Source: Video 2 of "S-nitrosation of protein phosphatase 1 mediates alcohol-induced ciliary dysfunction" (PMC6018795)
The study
The authors examine how alcohol exposure and S-nitrosothiol donors affect PP1 activity and ciliary beat frequency, using bovine axonemes, mouse tracheal tissue and cells, and primary human airway epithelial cells grown at air-liquid interface.

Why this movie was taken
Human airway cells were transduced with a lentivirus in which the ciliated-cell foxj1 promoter drives PP1 alpha fused to EGFP. Axonemes (the inner cores of cilia) were isolated from these cultures, their membranes removed with 0.1% Triton X-100, and ATP was added. They were viewed at 488 nm and 63X; light reports PP1-EGFP, though it looks whitish in the file. The supplement does not say whether the PP1 is wild-type or mutant, and mentions no alcohol treatment. Single panel; the blue circle and cross are an unexplained overlay. No clock, frame interval or scale bar is given. The video number comes from the file's caption.

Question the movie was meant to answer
In this membrane-free preparation, where is the PP1-EGFP signal, and do the objects carrying it move or stay still?

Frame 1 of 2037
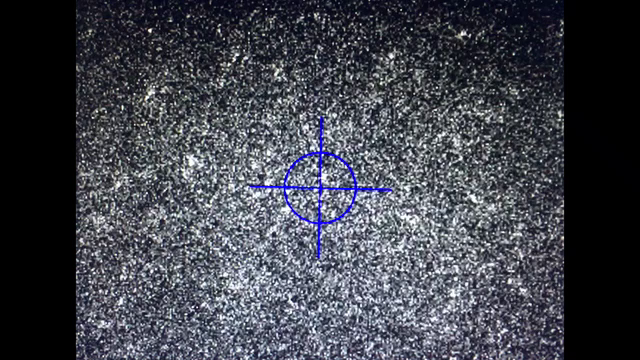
Ciliary axonemes, stripped of their membranes, are being asked whether they still hold PP1 and whether they can still move. Each motile airway axoneme is a cylinder of nine doublet microtubules around a central pair. Dynein arms burn ATP to slide neighbouring doublets, and linkers and radial spokes turn that sliding into bending. Kinases and phosphatases anchored to the scaffold tune the beat; in Chlamydomonas flagella, PP1 is found largely on the central pair. Triton should release the membrane and most soluble ciliary protein, so PP1-EGFP that stays on an axoneme is probably bound to it, directly or through a targeting subunit. The foxj1 promoter limits the fusion to ciliated cells, and added ATP supplies fuel the axonemes can no longer get from the cell.

At this moment PP1-EGFP is at best weakly resolved: a few small, brighter clusters are scattered through the preparation, probably single axonemes or clumps carrying the phosphatase. No cluster shows a clear rod or bend, and camera grain at this low light is nearly as strong as the signal, so some may not be real objects. Unbound fusion protein or out-of-focus axonemes could add to the diffuse light. Whether the axonemes are beating cannot be judged from one frame.

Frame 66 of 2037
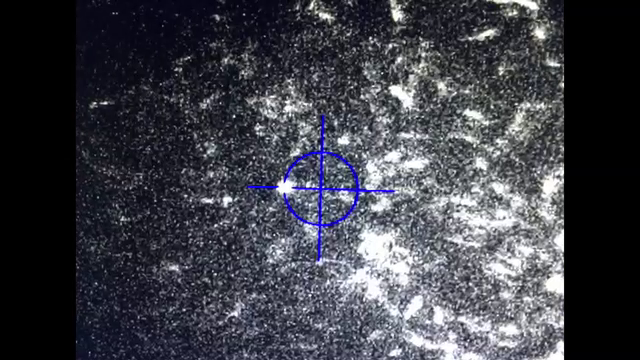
PP1-EGFP is held on discrete, solid pieces of the preparation rather than spread through the buffer. Many bright short rods, some slightly curved, and irregular clumps now stand against a dark background, as expected if the phosphatase stays anchored to the axonemal scaffold after Triton has removed the membrane. The rods are probably single axonemes or small bundles, and the clumps are probably axonemes stuck together; without a scale bar, length cannot confirm this, and the light cannot show where along or inside an axoneme PP1 sits.

The axonemes did not acquire PP1 here: the signal blurred away, then returned as streaks before sharpening, which fits a change of field and focus. The shared streaking is therefore not evidence of ATP-driven beating, which remains unjudged. A few of the first field's faint clusters persisted through its early frames, so those were probably real objects, while much of its diffuse light was probably camera grain.

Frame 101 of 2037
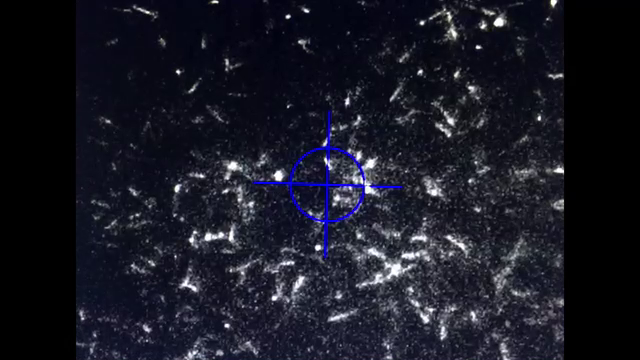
PP1-EGFP now marks well-separated axonemes, the clearest evidence so far that the phosphatase stays with the scaffold after membrane removal. Thin rods lie at many angles against a much darker background, so little PP1-EGFP seems to be free in the buffer. The Y- and X-shaped figures are probably crossing or stuck axonemes. Some rods look beaded, which could mean uneven PP1 along their length, overlapping pieces or camera grain.

These axonemes came into view when the field moved and refocused; they did not assemble here. Once sharp, they keep the same positions, angles and bends over the last few frames, with no visible beating or swimming. They may be stuck to the glass, damaged during isolation or not reactivated by ATP, but the interval is short and the camera may be repeating one exposure, so stillness is provisional.

The mostly parallel rods at frame 66 were probably partly motion smear, so their shapes were weaker evidence than I suggested.

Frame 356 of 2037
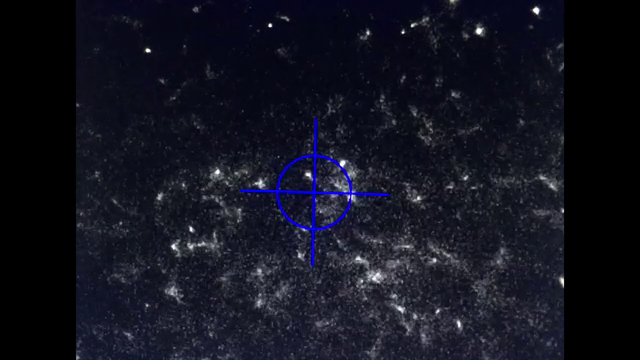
Most axonemes stay where they were, still carrying PP1-EGFP, but a few now swing back and forth at fixed sites. The bridge-like cluster and the branched clump keep their places relative to their neighbours, as expected if axonemes are stuck to the glass or to one another. The whole field's shift, mostly shared by the overlay, is not swimming.

The rods turn hazy early while several puncta stay sharp or come into view. A change of focal plane is the likeliest cause, with exposure and photobleaching possibly adding. PP1 leaving the scaffold is harder to argue, since signal remains at the old sites.

Beyond the circle's lower right, one piece switches between a flat bar and a raised, fuzzy tuft about every eight frames through much of the interval. A hazy body just past the crosshair's right arm changes about every eleven, while isolated puncta show no rhythm. These are probably axonemes held at one end and bending cyclically, driven by dynein using the added ATP; thermal jostling should not keep a fixed rhythm. Sparse sampling may disguise a faster true rate. A short bright body inside the circle tilts less regularly, so thermal turning remains possible there.

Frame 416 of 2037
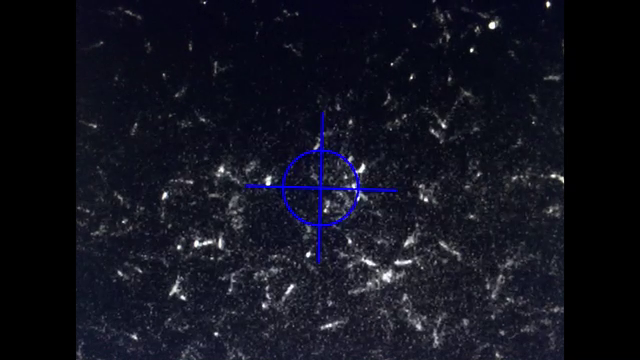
Most axonemes have kept both their PP1-EGFP and their places. The haze resolves into rods again, most abruptly at the end, and the bridge-like cluster and the branched clump return at their old sites. The recovered rods make lasting bleaching or PP1 loss poor explanations for the earlier dimming. Several puncta that had stayed sharp disappear as the rods sharpen, which fits a change of focal plane.

Local changes remain. The piece beyond the circle's lower right still goes between a flat bar and a raised shape, and ends as a short slanted rod, but this interval is too short to test its rhythm again. Beside the crosshair, one small body goes from a compact spot to a loop or box and then to a broken outline, while its neighbours hold position. A punctum inside the circle fades, brightens, then nearly disappears. These may be loosely tethered axonemes or fragments turning through the focal plane, driven by dynein or by thermal motion; focus alone could also alter their outlines.

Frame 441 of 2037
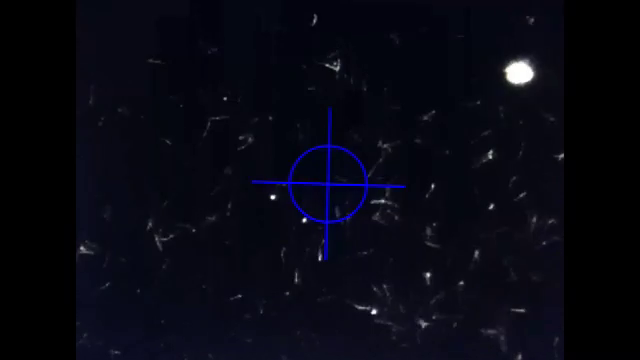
PP1-EGFP marks axonemes in what is almost certainly a second region of the preparation, so its retention after membrane removal is not peculiar to the first patch. The bridge-like cluster and branched clump are gone, and new thin rods, some gently curved, and small branching groups lie at many angles. The signal passed through a field-wide blur and shared streaks before sharpening, as when the stage and focus move, so the first axonemes were not seen to swim off or disassemble.

A large, saturated round body also appears, far bigger than any rod. It is probably a cell, nucleus or cell fragment carried through the isolation; PP1 is enriched in the nucleus in some other cells [PMC3792071], though PP1 alpha is mainly cytoplasmic in heart muscle cells [PMC6422231]. A fluorescent aggregate or autofluorescent debris is also possible. Its brightness may have lowered the camera's exposure, so the rods' dimness need not mean less PP1.

These axonemes are sharp only at the end, so whether they move or beat remains open.

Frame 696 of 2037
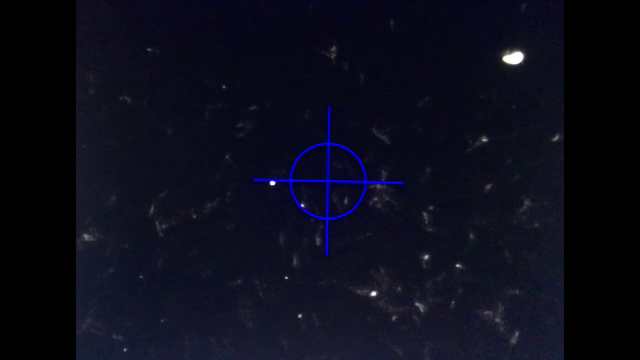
Axonemes in this second patch hold their places while still carrying PP1-EGFP, so like the first they are probably stuck to the glass or to one another. Rods, clumps and the overlay shift together, as movement of the recording would produce, while the arrangement persists; none visibly swims away.

The rods almost vanish at the very start, within a few frames of becoming sharp, then return gradually at their old sites, dimmer and hazier. The large body tightens into a bean at the same moment, its saturated area roughly halving. That shared drop points to the camera lowering its exposure for the bright body, not to PP1 leaving the scaffold, and the body's earlier roundness was probably glare rather than a cell rounding up. A few small puncta emerge while the rods are faint, so focus probably shifted too. Incomplete recovery leaves room for some photobleaching.

Beside the circle, a branched group loses its long arm from view, and the arched group below it becomes fuzzy. These could be free ends waving, driven by dynein or thermally, or simply dim and out of focus. No rhythm is detectable in pieces this faint, so beating is neither shown nor excluded here.

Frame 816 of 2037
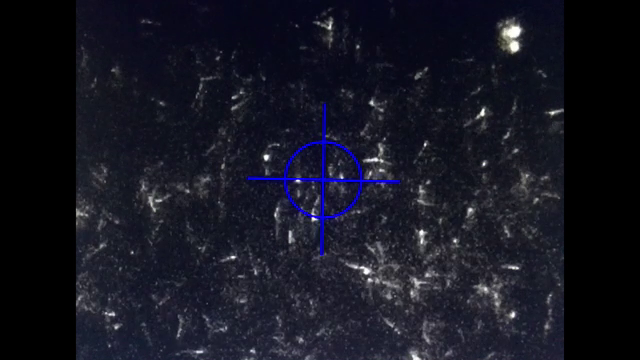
The second-patch axonemes still carry PP1-EGFP and are still anchored. They grow dimmer for most of the interval, then many thin rods and branched groups reappear abruptly around the same clumps and large bright body. These landmarks shift together, as stage movement would produce, so this is neither swimming nor new binding of PP1. Photobleaching now looks a poor explanation for much of the earlier dimming, although camera grain rises too, so exposure or gain probably adds to the recovery and brightness cannot measure bound PP1.

Before the shift, a small body beyond the branched group beside the circle alternates between a compact spot and a short slanted rod while its neighbours hold position. It may be a tethered axoneme or fragment rocking through focus, thermally or by dynein; no beat cycle is resolved.

The large body's two lobes and the rods' vertical smears could be motion doubling, so they show neither division nor bending.

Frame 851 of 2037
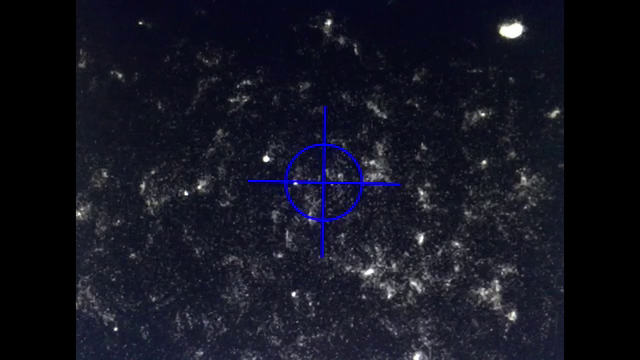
Tethered axonemes appear to move locally while their PP1-EGFP stays with them. While the rods are sharpest, the branched group beside the circle changes from a crossbar to a long slanted arm and back towards a crossbar, and the body to its right goes from a Y to a ladder-like figure, then to an upright with a foot. Neighbouring clumps hold position, so stage motion cannot readily explain this. Free ends are probably swinging about fixed points, by dynein using the added ATP or by thermal motion; changing focus could still alter which arms show. This is stronger evidence for local movement than before, but no repeating bend establishes a beat.

The rods then fade progressively into haze at their old sites as several puncta sharpen, again favouring a focal change over PP1 release, although faster swinging could add blur. The large body's two lobes merge almost at once, supporting motion doubling rather than division.

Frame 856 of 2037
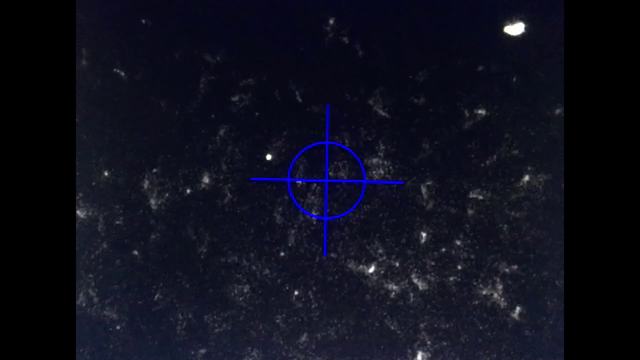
A few small bodies carrying PP1-EGFP seem to turn in place while the axonemes around them stay tethered, adding modestly to the evidence for local movement. Below the crosshair, a bright short body in the large clump changes from lying nearly flat to standing more upright, and the compact body above it becomes a small fork. Surrounding clumps keep their spacing through a slight shift shared with the overlay. The bodies are probably fragments or short axonemes pivoting on an attachment, by dynein or thermal motion. Each is seen to turn only once, and changing focus could still alter their outlines, so this is not a beat.

The haze at the other axoneme sites dims along with the camera grain, so lower exposure or gain probably explains much of the loss, rather than PP1 leaving the scaffold or bleaching. Everything looks unchanged at first, then differs together, so repeated exposures may hide the speed of turning.

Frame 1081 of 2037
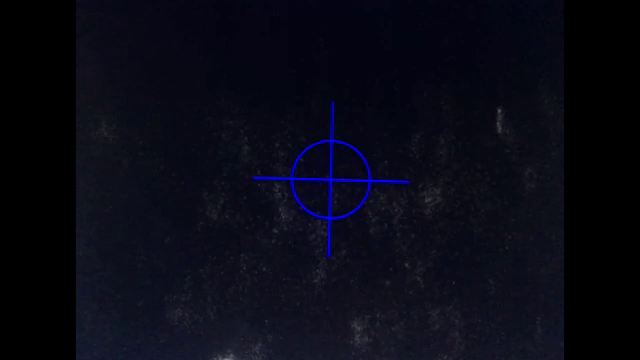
PP1-EGFP stays on the tethered axonemes until the whole field is lost, and at least one of them swings repeatedly. From dim haze, the rods return sharp at their old sites and most keep their position and angle. As they sharpen, the large body changes from a compact bean to a core with a fuzzy halo, and the bright punctum beside the circle softens. The rods therefore probably lie in a thin layer against the glass, with the large body at least partly in another plane.

Far to the right of the circle, beyond the ladder-like figure, the small body seen earlier switches between a compact spot and a slanted rod about every nine frames until around frame 937, while isolated puncta keep their shape. An axoneme fixed at one end and swinging in and out of the focal plane would look like this. The rhythm favours dynein using the added ATP over thermal motion, although sparse sampling may hide the true rate.

The bright body I thought turned below the crosshair now looks like one end of a longer rod at a steady angle, so focus explains that change at least as well.

At the end the field smears vertically together, including the large body, brightening and then dimming, which suggests another stage or focus move rather than PP1 release.

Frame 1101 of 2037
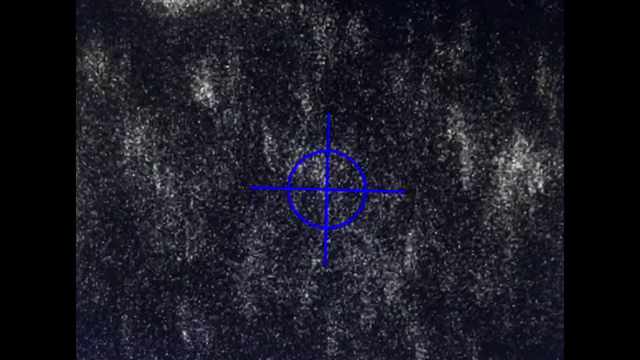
PP1-EGFP stays with solid pieces in what is probably a third region, so its retention after membrane removal looks general across the preparation. As the shared streaks briefly clear, short rods, puncta and a Y-shaped group appear with a bright, irregular body near the edge, an arrangement unlike the second patch. The pieces are probably axonemes, single or stuck together, and the larger body may be a cell fragment or aggregate.

These pieces keep their spacing as streaks are superimposed on them, then blur away together. Stage movement explains this better than swimming or PP1 release, and supports the earlier reading of the second patch's loss. The field-wide brightening comes with coarse grain, so it probably reflects exposure or gain rather than more bound PP1.

By the end only elongated hazy patches remain in a changed layout, so the field is probably still moving or out of focus. The pieces were clear too briefly to judge bending, and this interval adds nothing for or against ATP-driven beating.

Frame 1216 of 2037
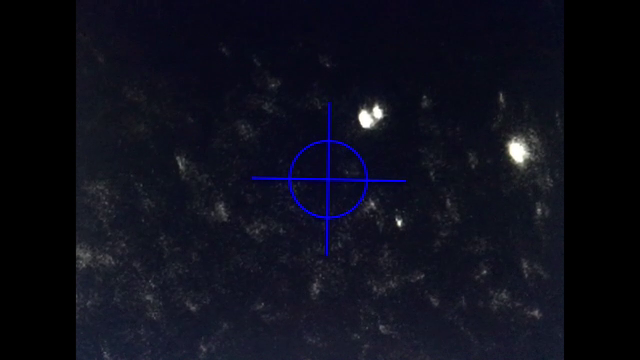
PP1-EGFP again marks many fine rods in yet another part of the preparation, so its retention on axonemes after membrane removal keeps recurring. A large, saturated round body passes and a grainy blur follows. The field then settles on a bright two-lobed body, a second compact body and a scatter of thin, separate rods at varied angles. The large bodies are probably cell fragments or aggregates.

These pieces hold their spacing through a slow drift shared with the overlay, so they are probably stuck down, and none swims. A short slanted rod left of the circle keeps its site, but its tilt varies by about twenty degrees in the first views. Its free end may be moving, by dynein or thermally, though the rod is dim and the spell too short to show a rhythm. At the end the rods become hazy patches while the bright bodies swell and the two lobes merge, so defocus explains this better than PP1 release or fusion.

The background goes nearly black when a saturated body is present and grainy when none is in view, supporting the suspected exposure adjustment; rod brightness still cannot measure bound PP1.

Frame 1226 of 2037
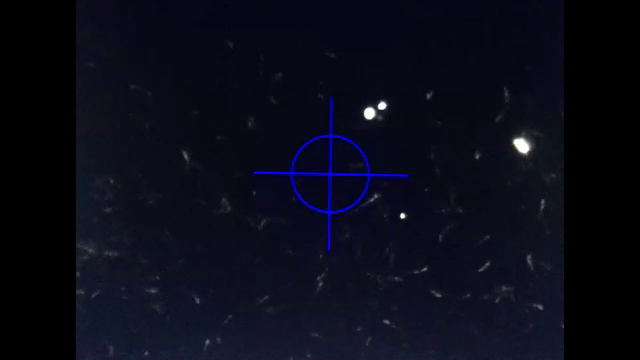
PP1-EGFP is still on the anchored axonemes, and they show no clear movement while sharp. The hazy patches brighten and then resolve into thin, separate rods at their old sites, several gently curved. The slanted rod left of the circle returns with the same tilt, so defocus rather than PP1 release explains the haze. The rods then keep their angles and curves, as axonemes stuck to the glass would. A fixed curve is a resting or trapped shape, not a beat, but this sharp spell is too short to rule out slow or intermittent movement.

The two-lobed body resolves into two separate round bodies, confirming that its apparent merging was blur. They sharpen together with the rods, so here they probably lie near the same plane, unlike the second patch's large body. Their smooth outlines suit aggregates or cell debris better than axonemes.

The grainy brightening occurred with these saturated bodies in view, so my simple link between their presence and a black background was too strong.

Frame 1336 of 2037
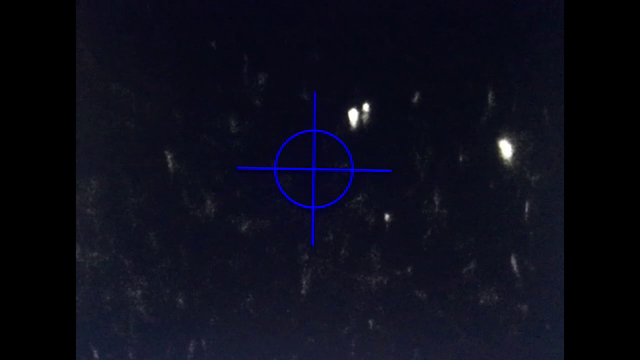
Most axonemes stay anchored through the longest sharp view of this patch so far, but one swings repeatedly. The slanted rod just outside the circle's lower right and the curved rods farther below keep their sites, angles and curves until near the end, apart from shifts shared with the overlay. The slanted rod left of the circle instead rocks between a flatter and a steeper tilt, some thirty degrees apart at the extremes, about every fourteen frames, roughly seven times. It is probably an axoneme fixed at one end and bent by dynein using the added ATP; thermal motion should not keep this rhythm, though sparse sampling may hide the true rate. When isolated mouse tracheal cilia are given ATP, only a few reactivate, and those attached at one end beat [PMC11312401]. The still axonemes may likewise be stuck, damaged or inactive.

The PP1-EGFP signal on the rods weakens gradually while their outlines stay sharp, and the saturated bodies also shrink a little. This shared fade points to photobleaching or falling exposure more than release from axonemes, although slow release cannot be excluded.

At the end rods and round bodies smear along one direction together, so stage or focus movement has probably resumed; this is neither bending nor PP1 release.

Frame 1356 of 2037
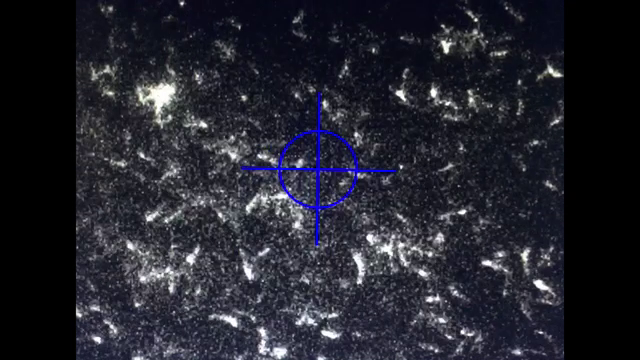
Another part of the preparation holds many axonemes that have kept PP1-EGFP without their membranes, now more densely packed, so this retention recurs across the sample. The two round bodies of the previous patch streak in the same direction as the rods and then leave, as stage movement would produce, and short rods, curved pieces, clumps and brighter irregular bodies replace them. The larger bodies are probably debris or stuck axonemes.

The new pieces next shift together towards the lower edge. The arched group beside the circle, the upright curved rod below it and the irregular bright body keep their spacing, so this is neither swimming nor coordinated beating. A thin curved rod near the crosshair's end looks shorter and thicker after the shift. It could have bent, but many rods sharpen at once, so focus is likelier.

The apparent stillness before the shift includes nearly unchanged grain, suggesting a repeated exposure, so it says little about beating. Brighter rods could be less bleached, but exposure may also have changed.

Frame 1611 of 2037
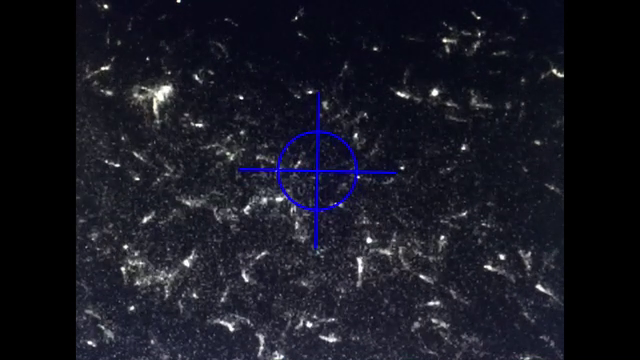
This densely packed patch now shows two kinds of axoneme, both keeping PP1-EGFP: most are firmly stuck, while a few move in place. The arched group beside the circle and the upright curved rod below it hold their sites, apart from shifts shared with the overlay, as the grainy glow falls and outlines sharpen.

From about frame 1450, a bright round spot just above that upright rod repeatedly puts out a short arm and loses it again, about every nine frames. A small body farther right changes shape at a similar pace, while neighbours stay unchanged. These are probably axonemes fixed at one end, whose free ends swing into and out of the focal plane. Their rhythm favours dynein using the added ATP over thermal motion, but the frames sample it too sparsely to give a true rate.

Left of the circle, one patch goes from a starburst to haze, rods and haze again, and a fan-shaped haze below the circle stays fuzzy beside sharp neighbours. Neither shows a rhythm, so grain, overlap at another depth and thermal motion explain these about as well.

The shared dimming and loss of grain suggest lower exposure more than PP1 release. The irregular bright body now shows a long arm, so it is more likely a clump bearing axonemes than structureless debris.

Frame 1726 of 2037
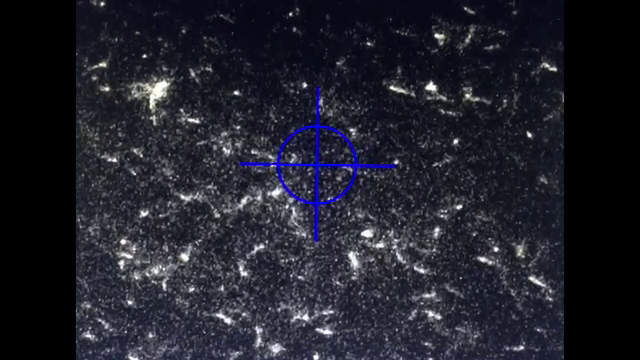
Most axonemes in this dense patch stay anchored with their PP1-EGFP, while a few keep swinging in place, now in a clear rhythm. The arched group beside the circle and the upright curved rod to its lower right persist through shifts shared with the overlay. The round spot above the upright rod extends and loses its short arm about every eight or nine frames through the whole interval, and the small body farther right keeps a similar pace. A rod above and to the right of the circle changes length and tilt more slowly, about every fourteen.

Different rhythms side by side rule out one shared vibration or a flickering exposure. These are probably axonemes held at one end and beating with dynein and the added ATP, out of step with one another, as separate axonemes would. Sparse sampling may disguise their true rates, and the bend itself is too small to trace.

Just left of the arch, a flat piece becomes a fuzzy tuft, nearly disappears and returns as a wavy line, and the fan-shaped haze sometimes resolves into a strand. Neither shows a rhythm, and grain is strong enough to alter such faint outlines. At the end many rods thicken and soften together, which suggests slight defocus or motion blur rather than PP1 release.

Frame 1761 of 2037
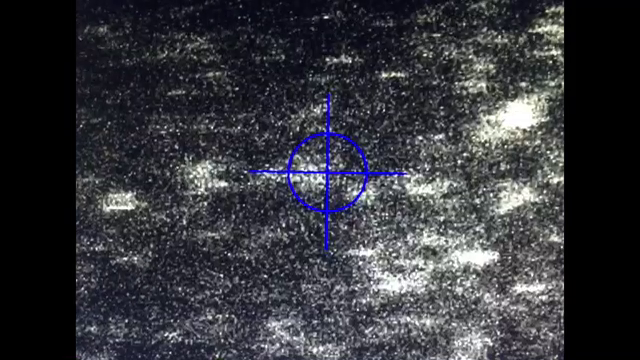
PP1-EGFP turns up on solid pieces in what is probably yet another part of the preparation, so the phosphatase's retention after membrane removal recurs, although fewer clear rods are seen here. The dense patch is lost in a field-wide grainy blur of shared streaks, as stage movement would produce, so its axonemes were not seen to swim off or release PP1.

When the view briefly clears, compact puncta, hooked pieces and small clumps predominate, with a saturated body near the edge that is probably debris or an aggregate. The small pieces could be axoneme fragments, tangled axonemes or axonemes seen end-on or slightly out of focus.

Left of the crosshair, two stacked spots and a hooked piece nearer the circle keep their spacing as they shift together. The spots look like bars before and after the clear view, so those shapes are motion smears rather than axonemes lengthening or bending. The sharp spell is too short to test beating, leaving the dense patch's local movements as suggestive, unproven evidence.

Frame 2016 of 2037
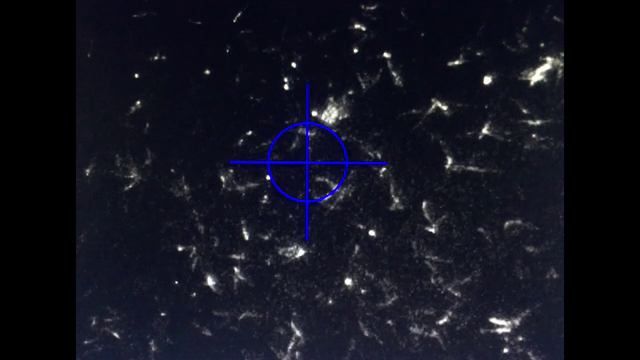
At least one axoneme in this part of the preparation now swings in a clear, repeating cycle while still carrying PP1-EGFP, and most of its neighbours stay anchored and still. Once streaks and grain clear, this proves to be the patch glimpsed before, moved sideways, and its bright edge body is now the clump above the circle. The upright piece with a side arm, the S-shaped group below it and the neighbouring bright punctum keep their sites and main shapes, apart from shifts shared with the overlay.

Farther right of the S-shaped group, a faint piece goes from an upper arch to a lower slanted bar and back about every seventeen frames, some nine times from about frame 1849. Between these it often shows as a closed loop or box, probably because one exposure catches both sides of the swing. A rod just below it and the round puncta do not share the rhythm, so focus, stage motion and exposure cannot explain it. This is probably an axoneme fixed at one end and beating, with dynein using the added ATP; thermal motion should not keep time like this. Sparse sampling may hide a faster true rate. A strand below the S-shaped group also rearranges, less regularly.

The anchored rods' signal changes little once sharp, so no obvious PP1 release occurs, though exposure adjustment could hide slow loss.

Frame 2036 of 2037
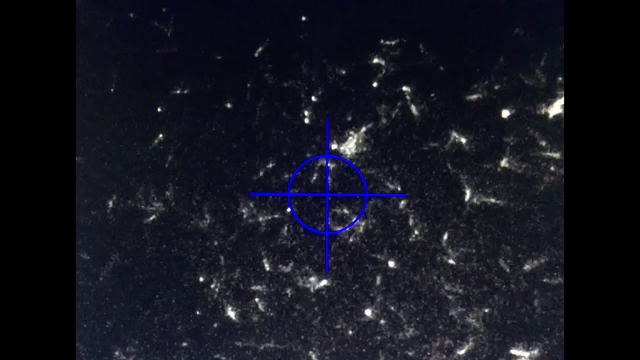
Most axonemes finish the movie anchored and still carrying PP1-EGFP, while at least one keeps swinging in place. The upright piece with a side arm, the bright punctum and the paired spots above the circle keep their spacing; the shift they share with the overlay comes from the recording, not from swimming.

The hooked arch far to the lower right of the circle becomes a slanted bar, returns to an arch and ends as a bar again, continuing the cycle seen before. This is probably an axoneme beating about an attached base with the added ATP. The clump just above the circle goes from a rounded mass to a narrower tuft and back, and by the end shows an arm pointing outward. Its ends may also be swinging, but it keeps no firm rhythm, and rising grain weakens the reading. Grain may also explain why the S-shaped group, which I called steady, breaks into two spots.

Overall, PP1-EGFP stays with membrane-free axonemes in every patch. Most are still, but a few show repeated, rhythmic swinging, as ATP-driven beating would produce. Without a clock or an ATP-free control, neither the beat rate nor its dependence on ATP can be established here.

